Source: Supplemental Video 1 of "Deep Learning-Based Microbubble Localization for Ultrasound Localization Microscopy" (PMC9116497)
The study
The authors train a neural network to locate gas microbubbles, a contrast agent that travels in the blood, in ultrasound images. They test it on simulations and on the surface vessels of the chorioallantoic membrane (CAM) of living chicken embryos grown outside the shell.

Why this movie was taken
It is the original B-mode (envelope-detected) input, before network processing. Definity microbubbles (50 µL) were injected into a CAM surface vessel just before imaging. Single grayscale panel: brighter means stronger echo. For experimental data, tissue signal was removed with a clutter filter. Imaging used a 20 MHz linear probe at the side of the dish, nine-angle plane-wave compounding, 1000 frames per second. The movie's playback rate relative to real time is not stated; the file repeats frames (about 400 distinct of 1598). No clock or scale bar.

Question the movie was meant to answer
How does microbubble signal in the CAM appear and change over time in ultrasound images before network processing?

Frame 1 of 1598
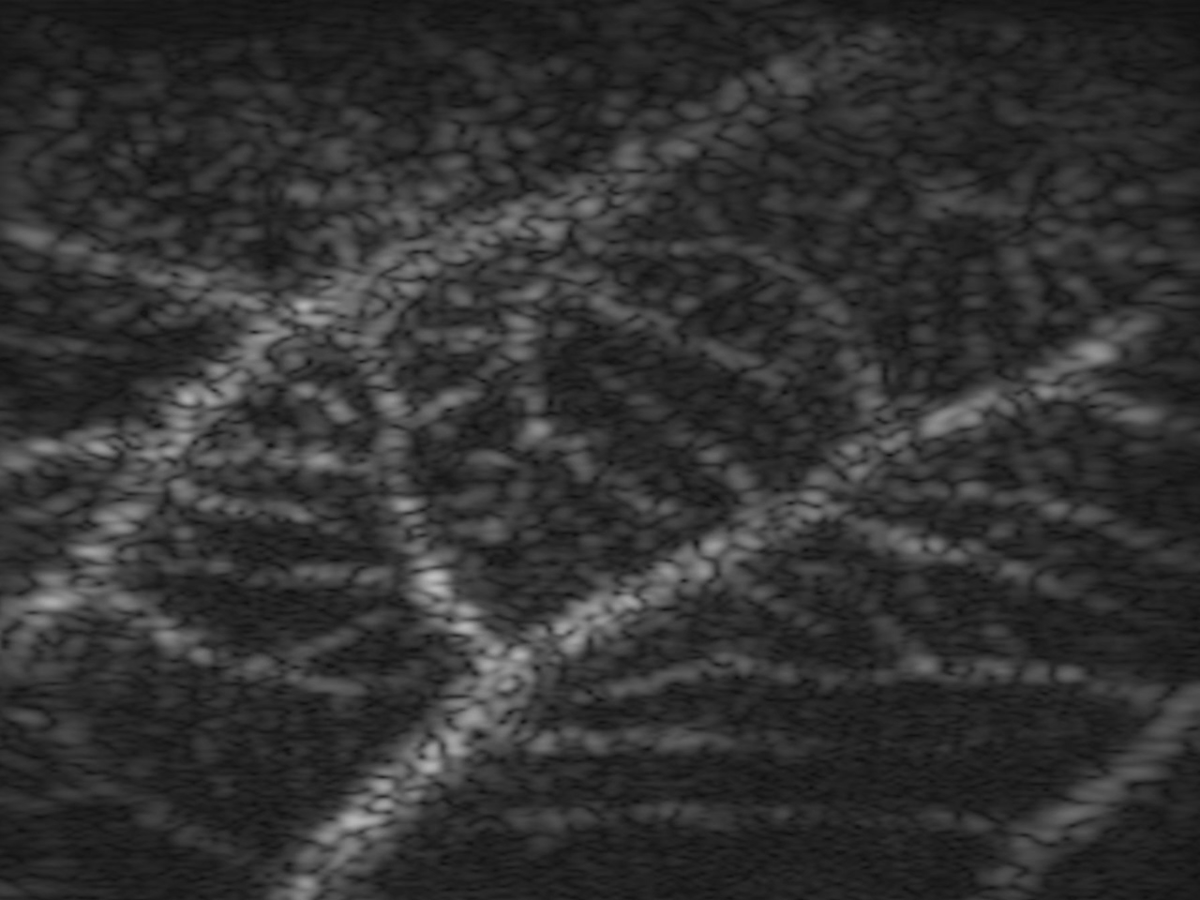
The chick embryo breathes through the chorioallantoic membrane, a thin sheet whose vessels its own heart perfuses: arteries bring oxygen-poor blood from the embryo, a dense capillary plexus exchanges gas, and veins return oxygenated blood. The injected Definity bubbles are lipid-shelled gas spheres a few micrometres across. They are small enough to travel with the red cells, generally stay inside vessels, and scatter ultrasound far more strongly than blood does. With the tissue signal filtered out, the remaining vascular echo mostly reports where moving bubbles are, so the recording probes how they pass through this network.

The circulation has already spread the bubbles widely. Two long trunk vessels run obliquely and nearly parallel, a third large vessel lies at the deep corner, and thinner branches leave the trunks, some of them bridging the space between. The trunks carry so many bubbles that their echoes overlap and interfere, giving a granular texture in which one grain need not be one bubble. Finer branches hold more separate, bead-like echoes, probably single bubbles or small groups. The weak speckle between vessels could include bubbles in unresolved capillaries, but also residual tissue signal or noise. One frame cannot show flow direction or distinguish arteries from veins.

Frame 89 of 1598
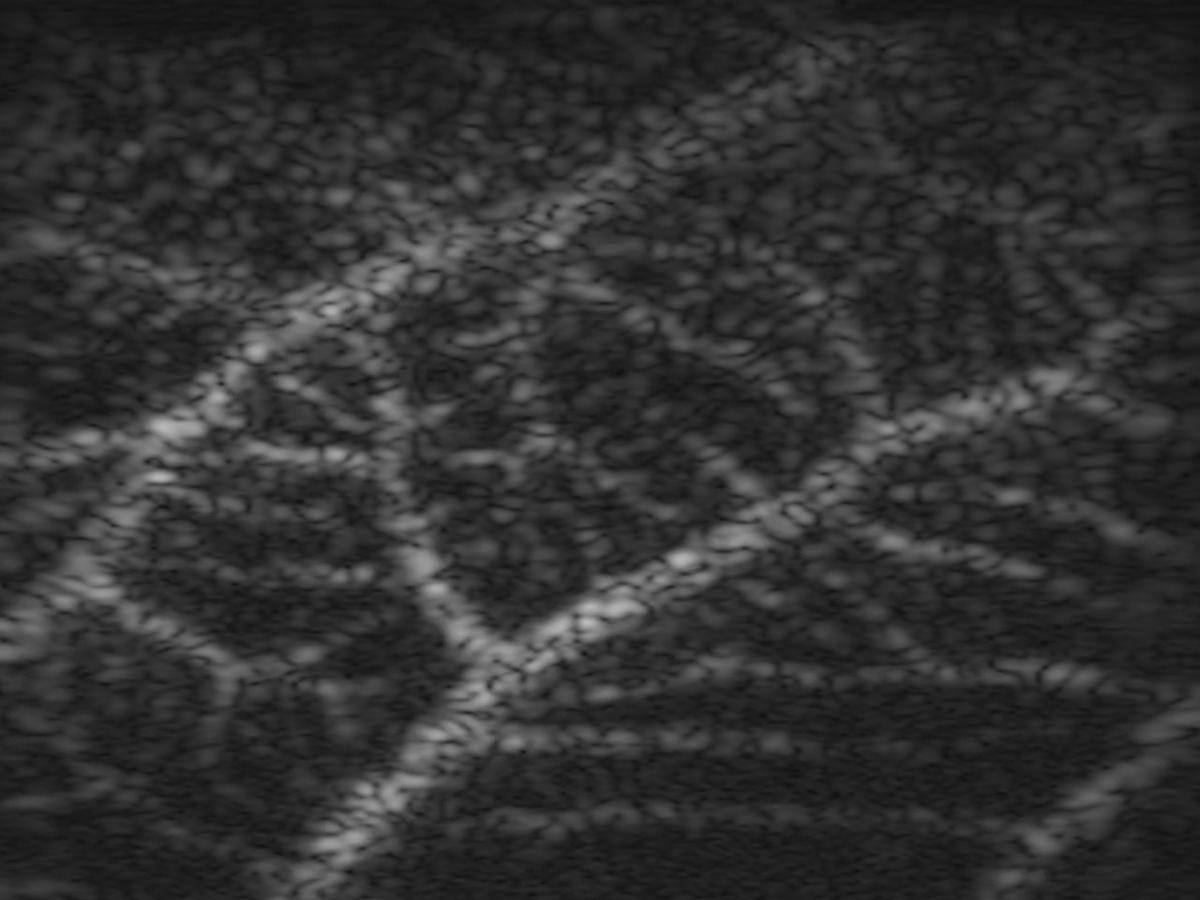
The embryo's circulation moves bubbles through a network whose layout does not change. The trunks and larger branches hold their course and width, while the grains inside them are completely rearranged between these two views. Followed a few frames at a time, however, the echoes slide along the vessels. They run toward the deeper end of both trunks, leave the upper trunk along its forked side branch, and enter the lower trunk through the connecting branch. This is a first sign that the upper trunk distributes blood, as an artery does, while the lower one collects it, as a vein does. In the fine vessels the sliding slows by roughly a quarter over this interval, so flow is not steady.

Supply to the finest vessels is less even. Below the upper trunk's deeper end, the side branch now shows a clear fork with a short twig running deeper. The twig was indistinct at first and came and went in between, so this is probably sparse bubbles and changing interference in an existing vessel. A vessel dilating or newly opening is unlikely over what is probably about 90 milliseconds, if each frame is one acquisition.

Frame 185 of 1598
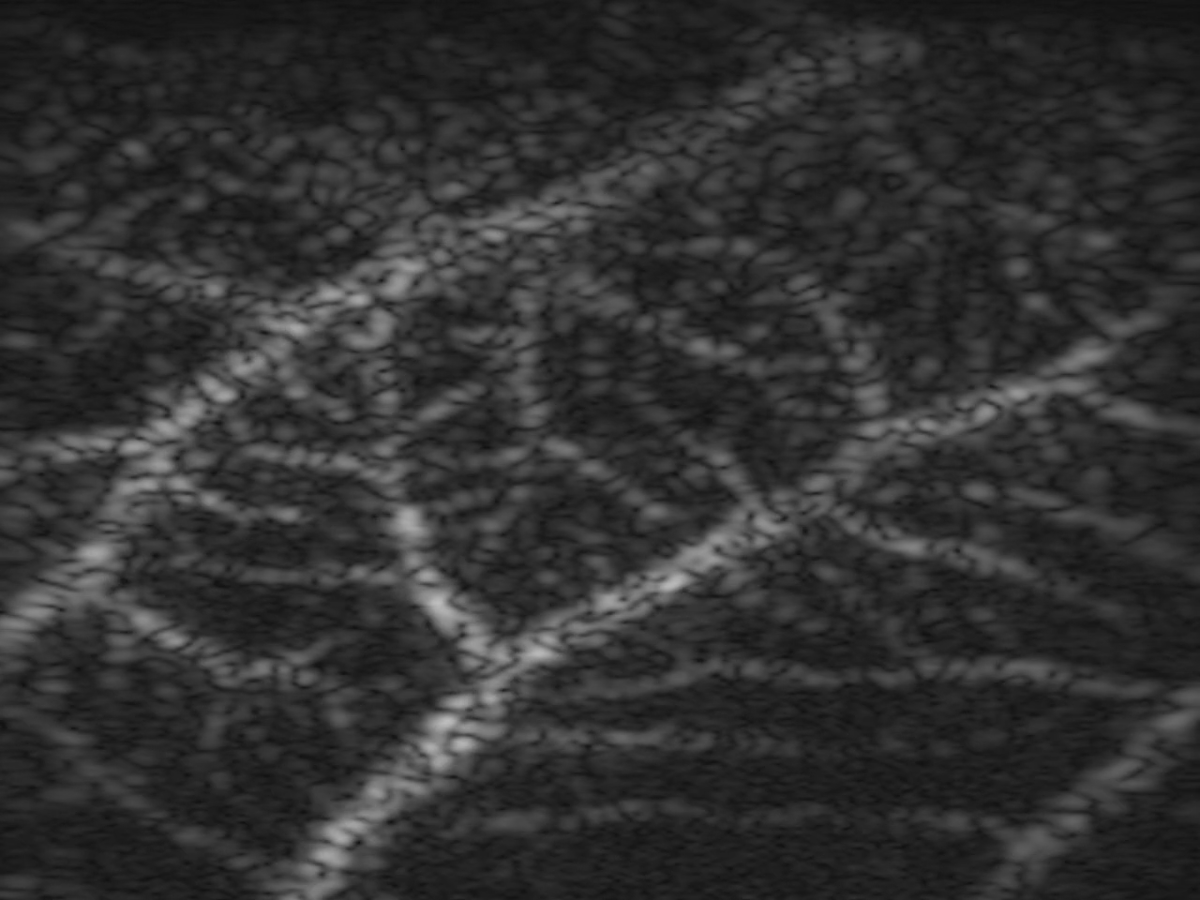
Flow through the fine vessels keeps slowing: by the end of this interval bubble echoes slide along them at roughly half the speed they had at its start, without reversing. A decline shared by arterial and venous branches suggests that the heart's driving pressure is falling between ejections, though no full beat has yet been seen.

Each fine vessel meanwhile shows its bubbles intermittently. Just below the upper trunk, a thin side vessel that was patchy before now shows as a short continuous line reaching toward the connecting branch, while the forked twig deeper down has faded to a few weak echoes. Such opposite changes in neighbouring vessels argue against an overall rise or fall in bubble supply. They fit uneven bubble spacing, with some flicker from interference, and strengthen the view that the twig was already there.

The trunks and the lower half of the connecting branch stay filled, with their courses unchanged, while the branch's upper half is patchy. Bubbles move down the branch into the lower trunk, whereas those in the fork move away from the upper trunk, as expected if the fine vessels are venous and arterial twigs of the CAM on either side of the capillary plexus.

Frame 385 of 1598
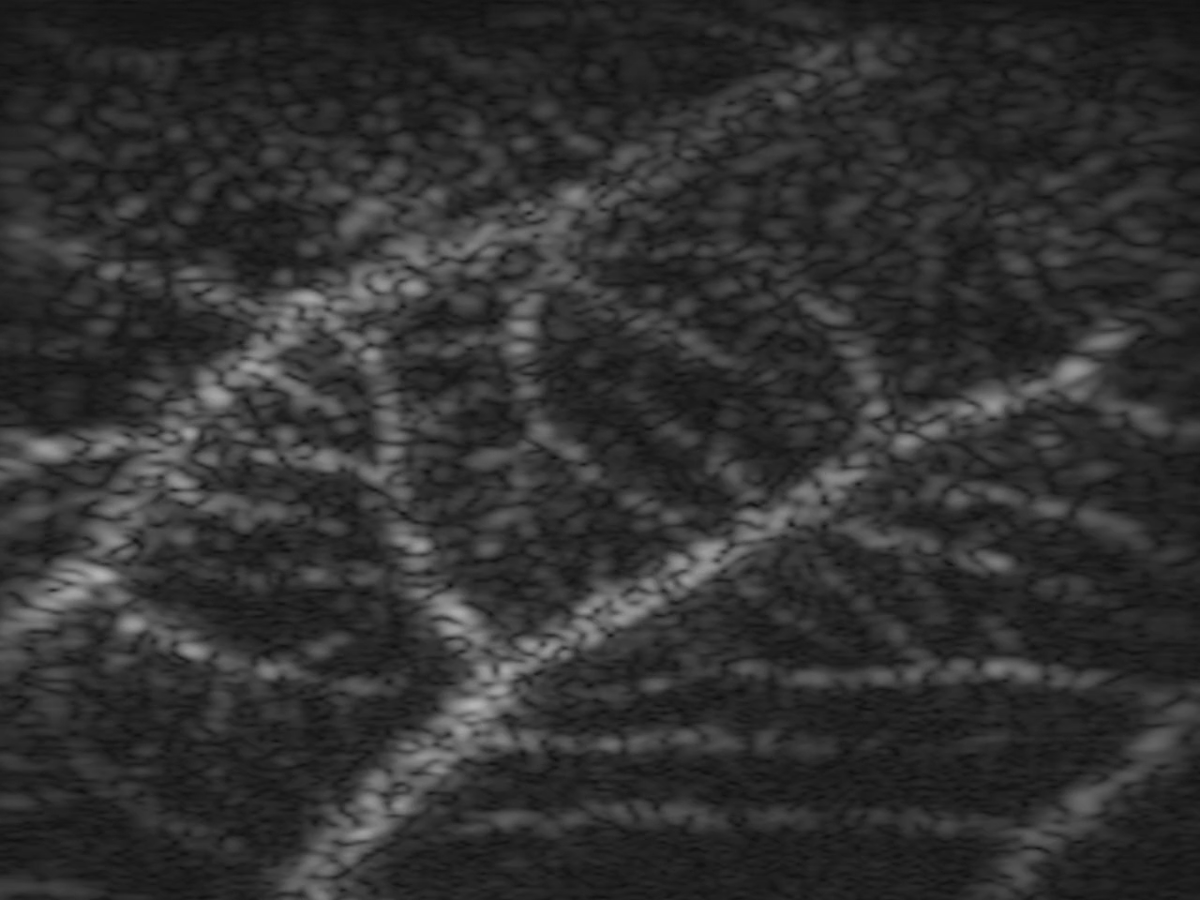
The circulation passes from its slowest flow so far into a strong acceleration. Bubble echoes in the fine vessels creep around frame 230, then speed up from about frame 260 and slide three to four times faster by frame 380. Twigs leaving the upper trunk and twigs feeding the lower one speed up together, so this is most likely the pulse from a heartbeat reaching the whole bed, rather than a local change.

Bubbles now trace the connecting branch almost unbroken between the two trunks; its upper half was patchy before and flickers through the interval. A neighbouring curved vessel is also clearer near the upper trunk, though less steadily. Within the connecting branch the echoes move toward the lower trunk, and in that neighbour they move away from the upper one. If either vessel joins both trunks it would carry blood from upper to lower, but overlapping or meeting twigs could look the same.

The forked twig has reappeared while a straight side vessel nearby has broken into beads, further supporting uneven bubble spacing and interference. The trunks remain supplied, although the lower trunk's deep stretch dims slightly after the acceleration begins.

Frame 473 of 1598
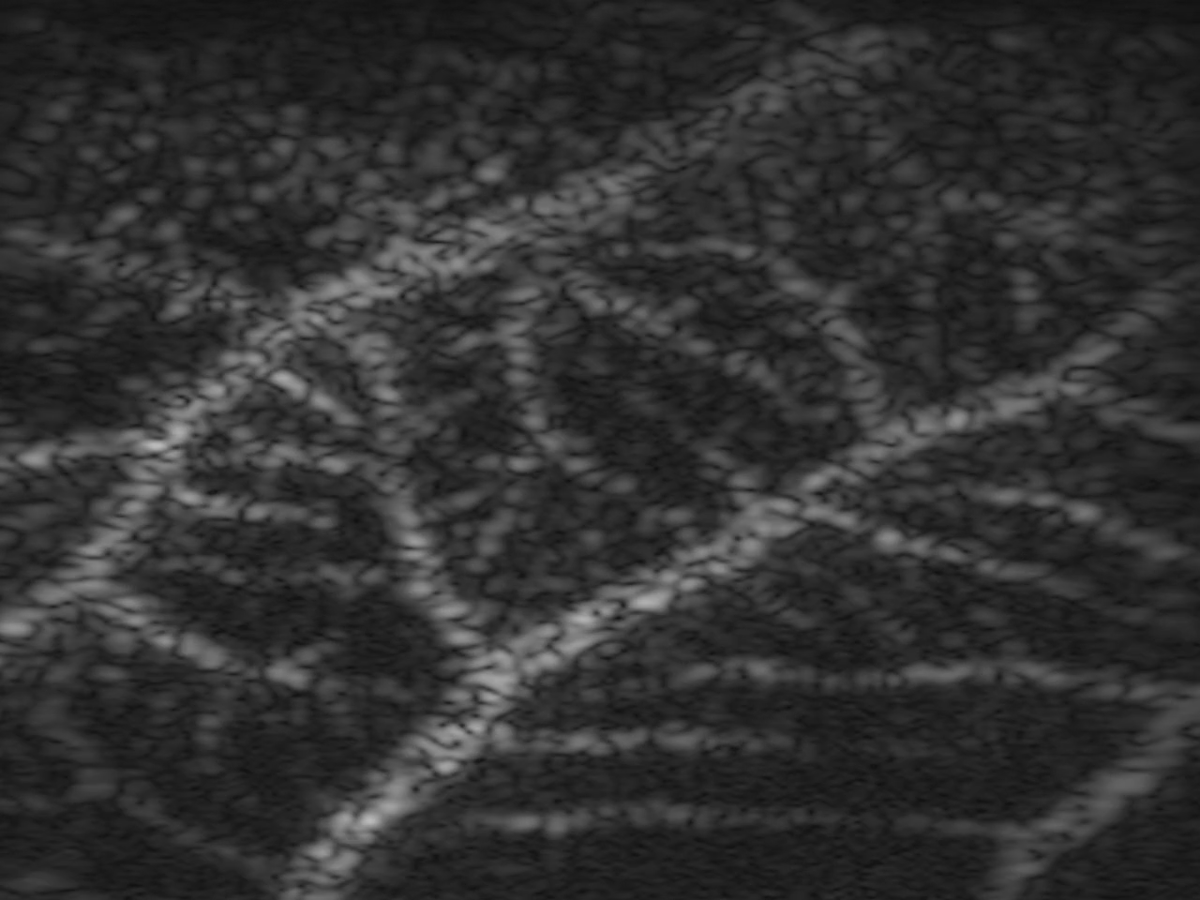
Flow is now easing after its peak: bubble echoes in the fine vessels still slide quickly, but they lose roughly a quarter of their speed over this interval. The slower fall after a rapid rise resembles a pulse wave passing through the membrane's vessels.

The connecting branch stays broad in its half nearer the lower trunk, while the upper half has broken up again. A thin side vessel from the upper trunk's side appears to meet it near the middle, and bubbles in that vessel move toward the branch. The branch's own bubbles move on into the lower trunk, so its lower half collects blood from several twigs. It is therefore better read as a tree draining into the lower trunk, its twigs reaching among those of the upper trunk, than as a simple bridge.

Elsewhere, the forked twig fades and returns, and a side vessel below the lower trunk goes from patchy to a nearly continuous line. These changes again fit bubble spacing and interference, since the trunks show no sustained filling or emptying over what is probably about 90 milliseconds.

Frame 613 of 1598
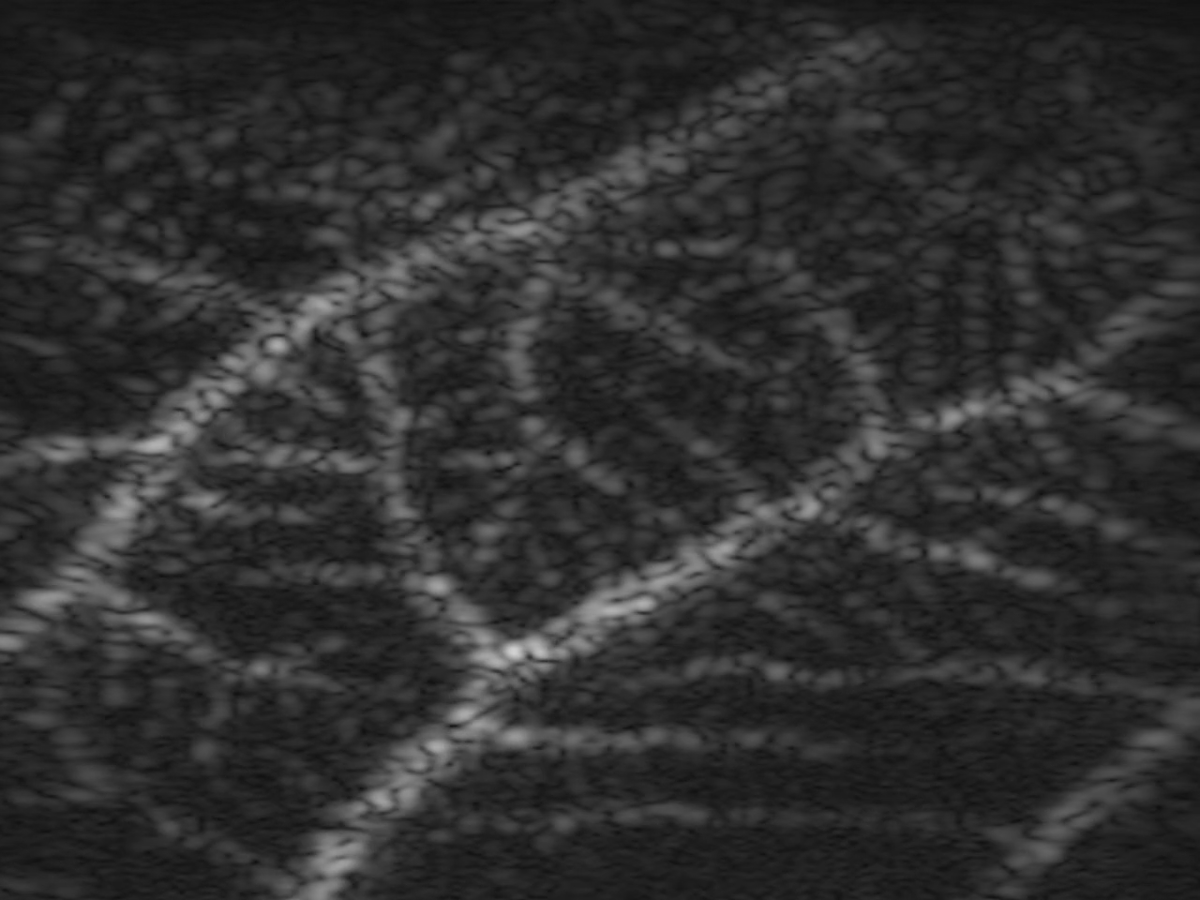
Flow through the bed keeps falling: by the end, bubbles in the fine vessels slide at less than half the speed they had at the start, about as slowly as around frame 230. The circulation has therefore gone through nearly a whole cycle of slow, fast and slow flow, in the vessels leaving the upper trunk and in those feeding the lower trunk.

The connecting branch carries bubbles along its whole length again. Its broken upper half becomes a nearly continuous line early in the interval, thins out at times, and is still traceable up to the upper trunk at the end, so its earlier break-up was only a brief gap. Thin side vessels from the upper trunk's side keep appearing to meet the branch, the clearest near its middle, and their bubbles move into it. This strengthens the picture of a small draining tree with several twigs.

The upper half becomes traceable faster than bubbles drifting at the measured speed could sweep its length. Bubbles already inside, shifting and changing their interference, therefore probably contribute as much as arrivals.

The short side vessel near the upper trunk fades into weak echoes, while the trunks remain supplied.

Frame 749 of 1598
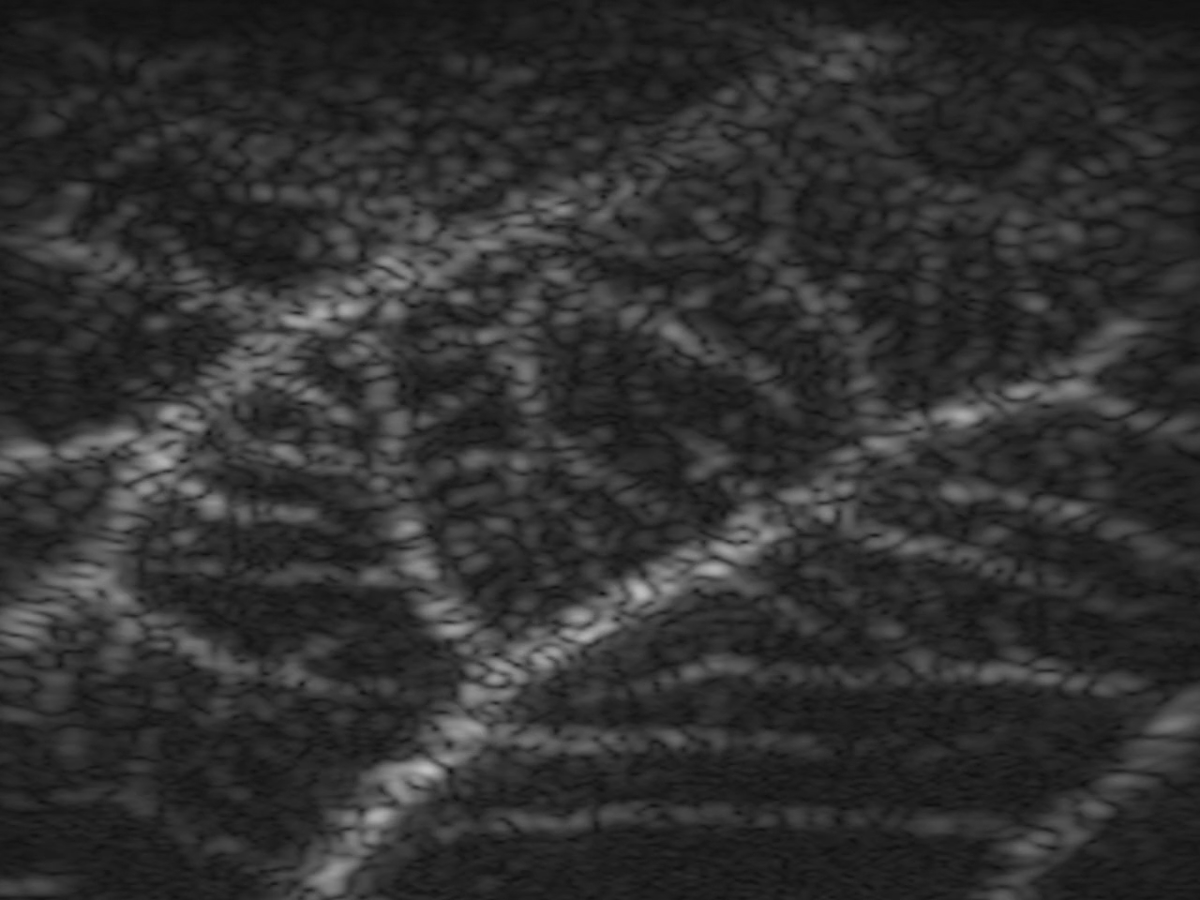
A new heartbeat probably reaches the membrane during this interval. Bubbles in the fine vessels creep until about frame 670, then speed up by about two and a half times by the end. The previous acceleration began about 400 frames earlier. If each frame is one millisecond, as the 1,000-per-second acquisition implies, that is about 2.5 beats per second, or 150 per minute; a related ultrasound study found CAM blood velocity cycling at 2 to 3 per second (PMC10461750). Vessels on both sides of the capillary bed speed up together.

The two trunks differ in bubble signal. The upper trunk's shallow stretch dips only briefly and recovers, whereas the lower trunk's deep stretch becomes modestly dimmer as flow accelerates. Fewer bubbles returning through it is possible, but so are changed interference or a different response of the clutter filter to faster blood.

The small-vessel layout becomes clearer. Roughly parallel twigs between the upper trunk and the connecting branch brighten in turn, and a deeper one carries bubbles into the branch's lower half. The deepest side vessel below the lower trunk ends as a nearly continuous line to the corner vessel, its bubbles moving from the corner vessel toward the trunk.

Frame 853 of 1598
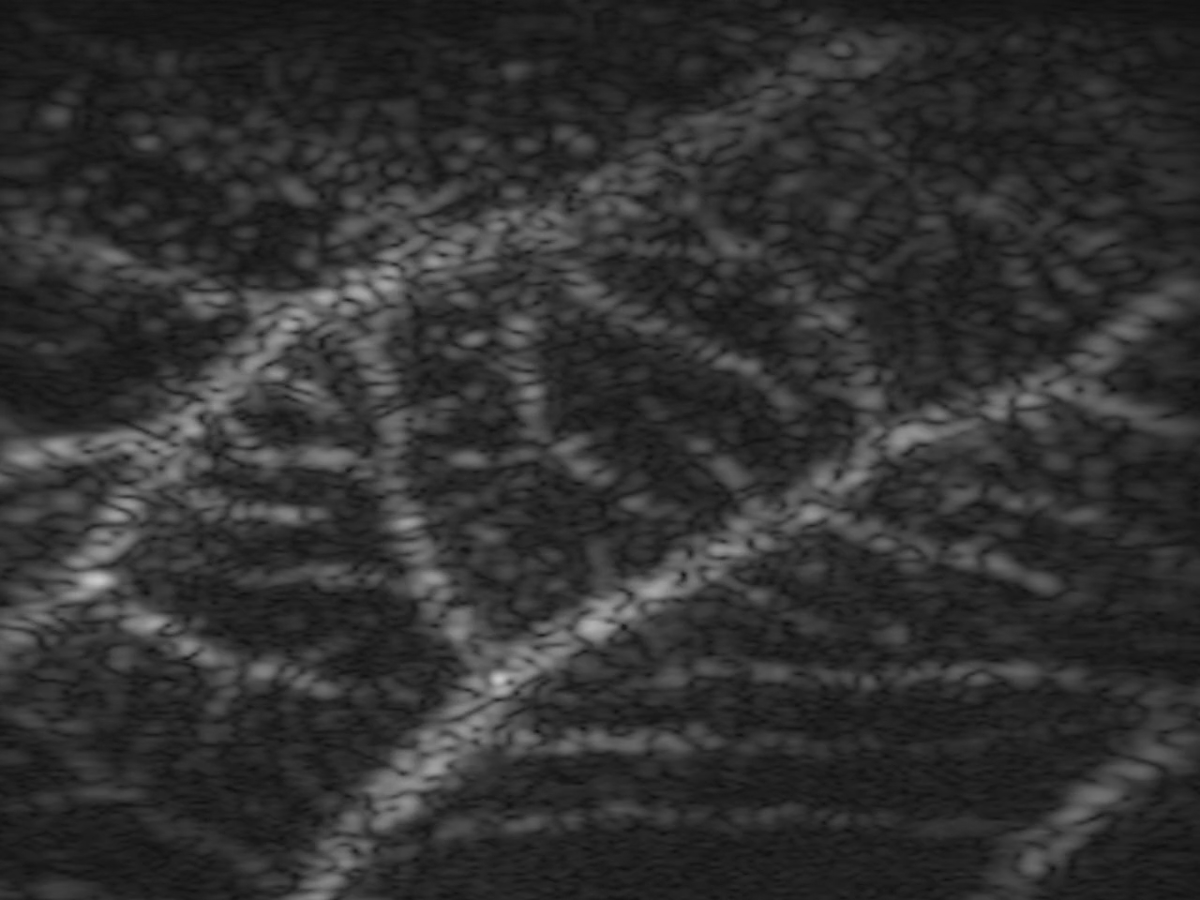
Flow is near its peak, and the fine vessels now suggest two trees interlocking. Between the upper trunk and the connecting branch, the middle twig repeatedly starts at the trunk and stops short of the branch, its bubbles moving outward from the trunk. The next deeper twig joins the branch and fades toward the trunk, its bubbles moving into the branch. Not all these parallel twigs feed the branch, then. Similarly, an oblique twig, now traceable almost back to the upper trunk, fades just before the lower trunk.

In the CAM, small arterial and venous branches are known to interdigitate next to the site of gas exchange (PMC10461750). Blood diverges from the upper trunk into its twigs and converges on the lower trunk, so the upper is most likely an artery and the lower a vein, with unresolved capillaries between their tips.

Some vessels still look like complete bridges: a curved one briefly traced nearly to the lower trunk, then broke into beads. Its bubbles move away from the upper trunk, so it could be an arterial twig overlapping a venous one.

The lower trunk's far stretch brightens while its deep stretch stays dimmer and the upper trunk is unchanged, so bubble signal varies locally along a trunk.

